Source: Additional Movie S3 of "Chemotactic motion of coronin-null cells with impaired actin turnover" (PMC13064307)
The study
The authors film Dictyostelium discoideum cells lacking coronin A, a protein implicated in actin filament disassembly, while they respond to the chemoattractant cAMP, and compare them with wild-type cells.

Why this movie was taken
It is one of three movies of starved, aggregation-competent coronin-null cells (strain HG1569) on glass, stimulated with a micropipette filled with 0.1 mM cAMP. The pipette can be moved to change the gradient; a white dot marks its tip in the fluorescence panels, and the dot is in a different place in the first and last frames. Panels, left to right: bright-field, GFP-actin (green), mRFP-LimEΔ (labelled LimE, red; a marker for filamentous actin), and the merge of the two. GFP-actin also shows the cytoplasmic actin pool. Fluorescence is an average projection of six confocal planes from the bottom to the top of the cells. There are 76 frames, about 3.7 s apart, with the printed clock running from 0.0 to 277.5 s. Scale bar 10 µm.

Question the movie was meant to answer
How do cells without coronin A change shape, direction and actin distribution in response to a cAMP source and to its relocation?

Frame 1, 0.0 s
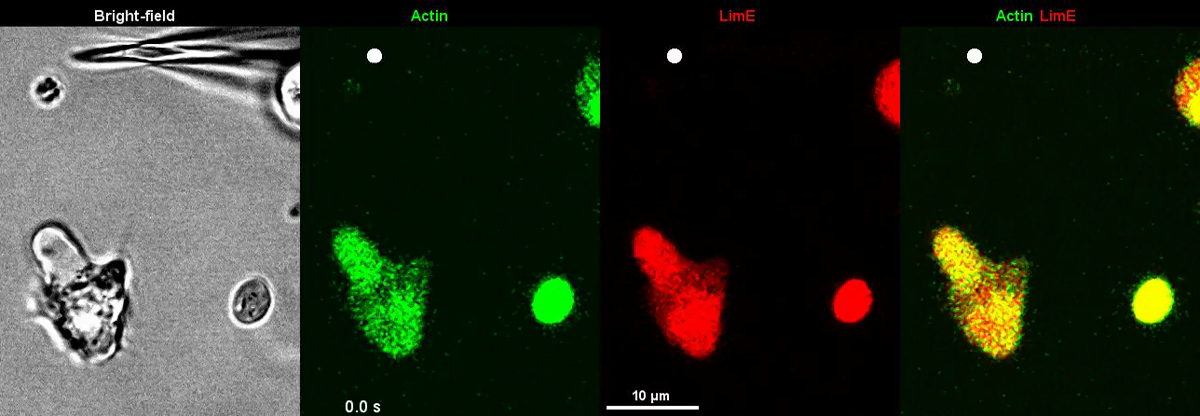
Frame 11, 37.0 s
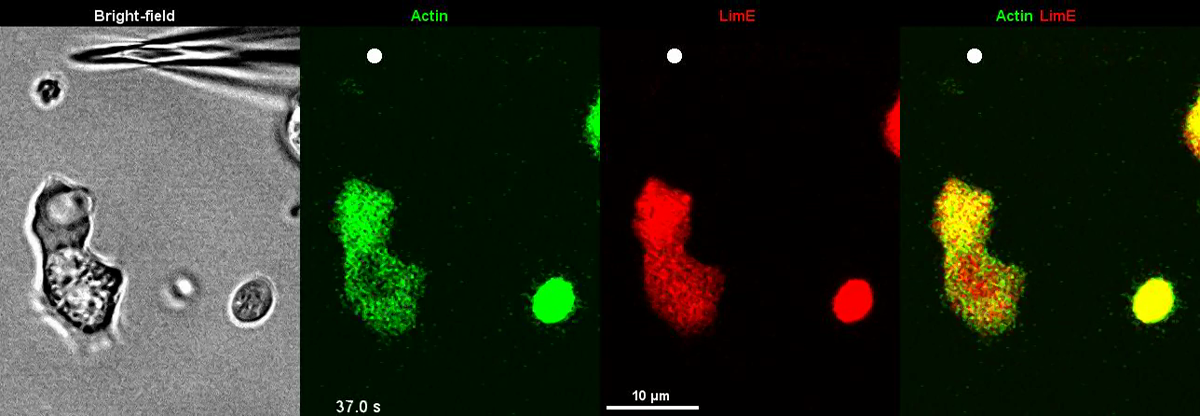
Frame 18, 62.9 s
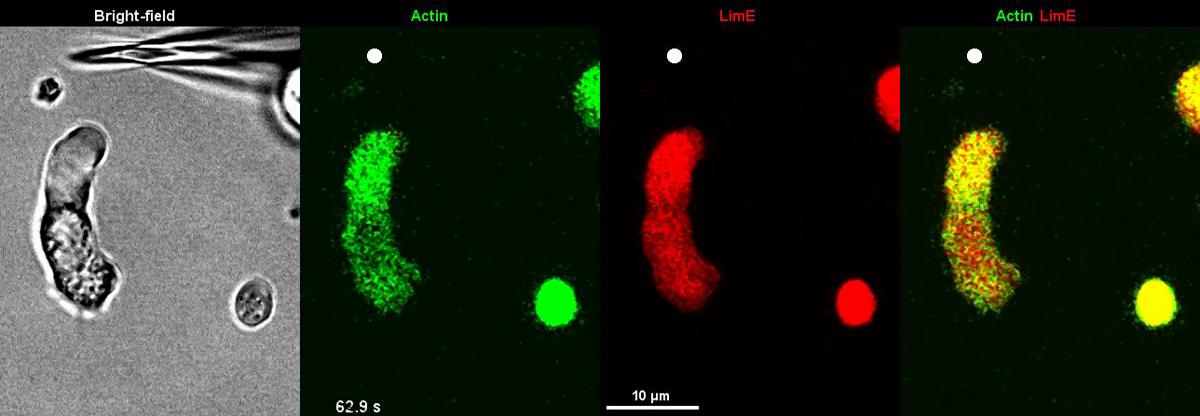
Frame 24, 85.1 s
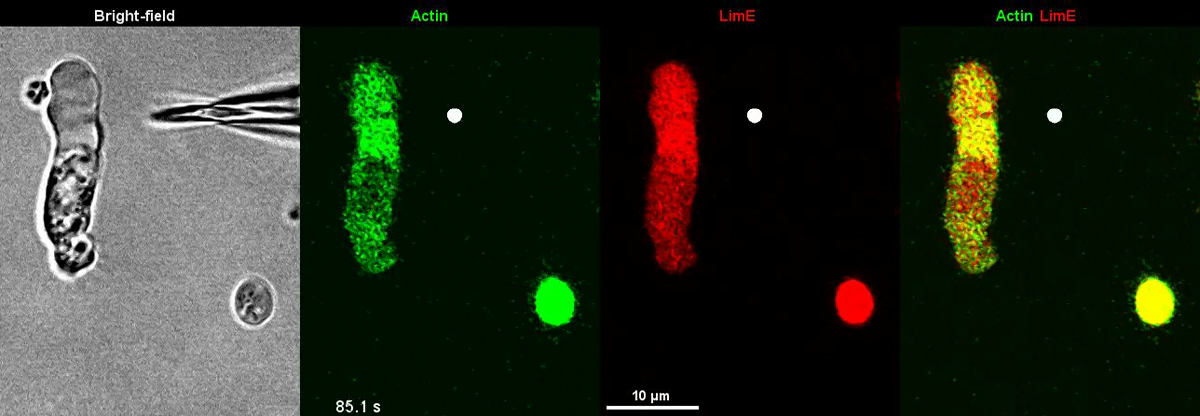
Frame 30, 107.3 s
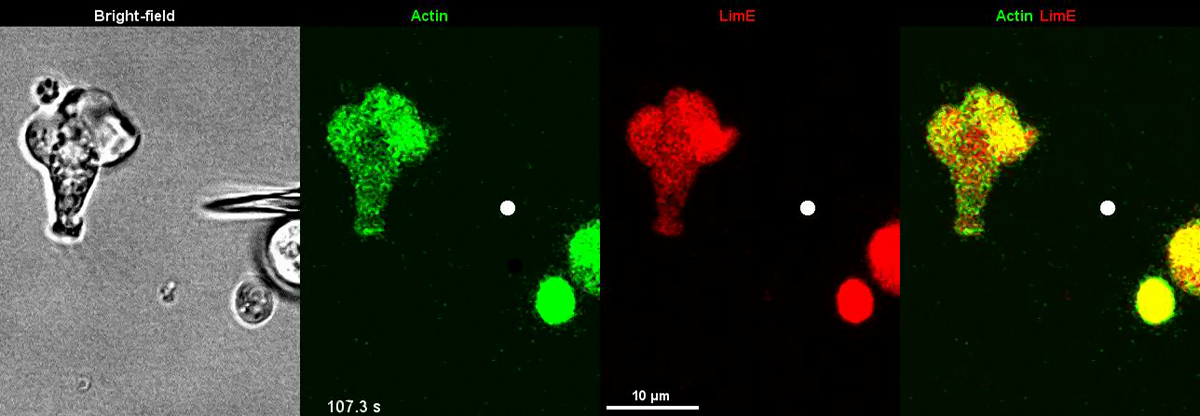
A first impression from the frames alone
The front is a bulk actin-filled plug, often with a sharp straight boundary against the granular body. Seen: GFP-actin and LimEΔ fill the front throughout rather than outlining a rim. The zone excludes granules in bright-field. At 14.8, 70.3 and 77.7 s (frames 5, 20, 22) the LimEΔ step spans the whole cell width at or near the granule boundary, without a matching narrowing there. Known: Dictyostelium fronts usually carry a thin filament-rich margin, and coronin is implicated in filament disassembly. Inference: slow disassembly may let the filament-rich zone persist and thicken into a gel that excludes organelles. Its depth would then be set by the advance speed multiplied by filament lifetime. Average projection cannot separate a filled volume from a cortical shell, and LimEΔ clips in places.

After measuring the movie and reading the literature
Actin-rich front sharply separated from the granular body
In one crawling amoeba lacking coronin, the clear front half is filled with actin label up to a sharp border with the granular body, as the source paper already reports.

The first reader saw a clear, rounded front filled with actin label and cut off sharply from the granular body. In this one cell that is real. A step in GFP-actin fits 71 of 76 frames, with median front/body ratios of 1.83 for GFP-actin and 1.44 for LimEΔ, and 1.65 and 1.29 in 16 frames with little clipping. The border lies about 9.4 µm behind the tip, follows the start of the granules (rho 0.69) and sits 1.4 µm deeper. In 3 of 3 named frames both halves of the cell show the LimEΔ step within 0.5 µm of each other, without a constriction. In others the LimEΔ border is broad; GFP-actin has the sharper edge. The enrichment recurs in 3 of 3 other coronin-null movies with a usable channel, one by eye, though a cell in S4 loses it in one sampled frame. No matched wild-type movie is available.

The paper already reports this: text, line scans of what appears to be this cell in Fig 2C, and the scheme in Fig 6. Tests that would decide the interior of this live cell, such as a volume marker, bleaching or single planes, cannot be run here. The paper's fixed cell (1 shown) has filaments inside the front and only a thin cortex around the body, but unevenly, so "uniform plug" is too strong. A taller front and organelle exclusion probably add to the step. Slow turnover as cause is inferred from the mutant: hyaline area 53% against 29%, 10 cells each.

Depth set by speed times filament lifetime is undecided. Zone length correlates with speed 4-15 s earlier in both straight runs (rho about 0.4-0.7), but weakly in S2 (at most 0.32), and a fixed-lifetime prediction beat a fixed depth in 0 of 3 runs, one of them an unfair test. Zone length also scales with cell length (rho 0.65). I withdraw my earlier suggestion of constant depth.

New area is label-rich at once: 40 of 42 patches for LimEΔ and 35 of 42 for GFP-actin exceed depth-matched body signal, including 3 of 3 side bulges, although GFP-actin is at only 0.84 of the old front. This argues against empty blebs, as the paper says; flow versus assembly is untested.

Seen: enrichment, border, registration, recurrence. Untested: cause, gel mechanics, what excludes organelles. One incidental point: decoded S3 and S4 match Fig 2C and 2B, opposite to the legends. Overall, a correctly seen feature that is the paper's headline result.

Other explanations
1. Taller front brightening the projection. For: the front in Fig 3B yz is visibly taller than mid-body (by eye, 1 cell). Against: the single LimEΔ plane is brighter in front too. Contributes, 60%; sole cause, 7%.
2. Organelle exclusion raising any soluble probe, named by the authors. For: GFP-actin, with its soluble pool, steps more than LimEΔ. Against: phalloidin. Contributes, 60%; sole cause, 8%.
3. Filament-free bleb. Against: phalloidin; newly covered area exceeds depth-matched body for LimEΔ in 40 of 42 patches (median 1.42x) and GFP-actin in 35 of 42 (1.19x). For: 7 of 42 GFP-actin patches do not exceed body, and new area has only 0.84x the old front's GFP-actin. Under 5%.
4. Display clipping or bleach correction: clipping reaches 57% of a red box in frame 32, but the step survives in low-clip frames. 3%.
5. For the three distinct new side bulges (frames 27, 28, 56), 3 of 3 exceed body in both channels in their first frame. Flow of existing material versus new assembly is untested; summed signal varies within about 10% during the turn, compatible with both.

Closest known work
PMC13064307 (source; opened): same cells, same claim, same mechanism; this is the nearest. Left as new: only border-width and length-versus-speed measurements on one or two cells. Its cited older reports of the broad hyaline front and raised F-actin were not opened.
PMC8727941 (opened, passages): gmfA-null Dictyostelium pseudopod area (GFP-Arp3) 2.8 times wild type; loss of another actin-disassembly factor enlarges the front, but the cell is fan-shaped; it notes coronin deletion is not keratocyte-like.
PMC2851664 (opened, passages): coronin marks disassembling actin at the back of waves; supports the mechanism, not null fronts.
PMC7073074, PMC5800805, PMC7725310: search hits only, not opened.

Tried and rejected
My earlier reading that zone depth is near constant and independent of speed was rejected: lagged correlations are positive in both runs, the length spans 6.2-11.6 µm here, and in S2 it grows from about 9 to 17 µm (S2 lengths about 6% too high, as its scale bar measured about 85 px against the 80 used). A misplaced box in frame 27 gave body-level signal; depth-matched new area gave 128 v 100 and 166 v 115, so an empty first frame was rejected. LimEΔ fits at the turns hit limits or fit poorly and were not used for sharpness. S1 was not used as a quantitative control. S6 was not measured cell by cell. Fig 3B height was judged by eye.

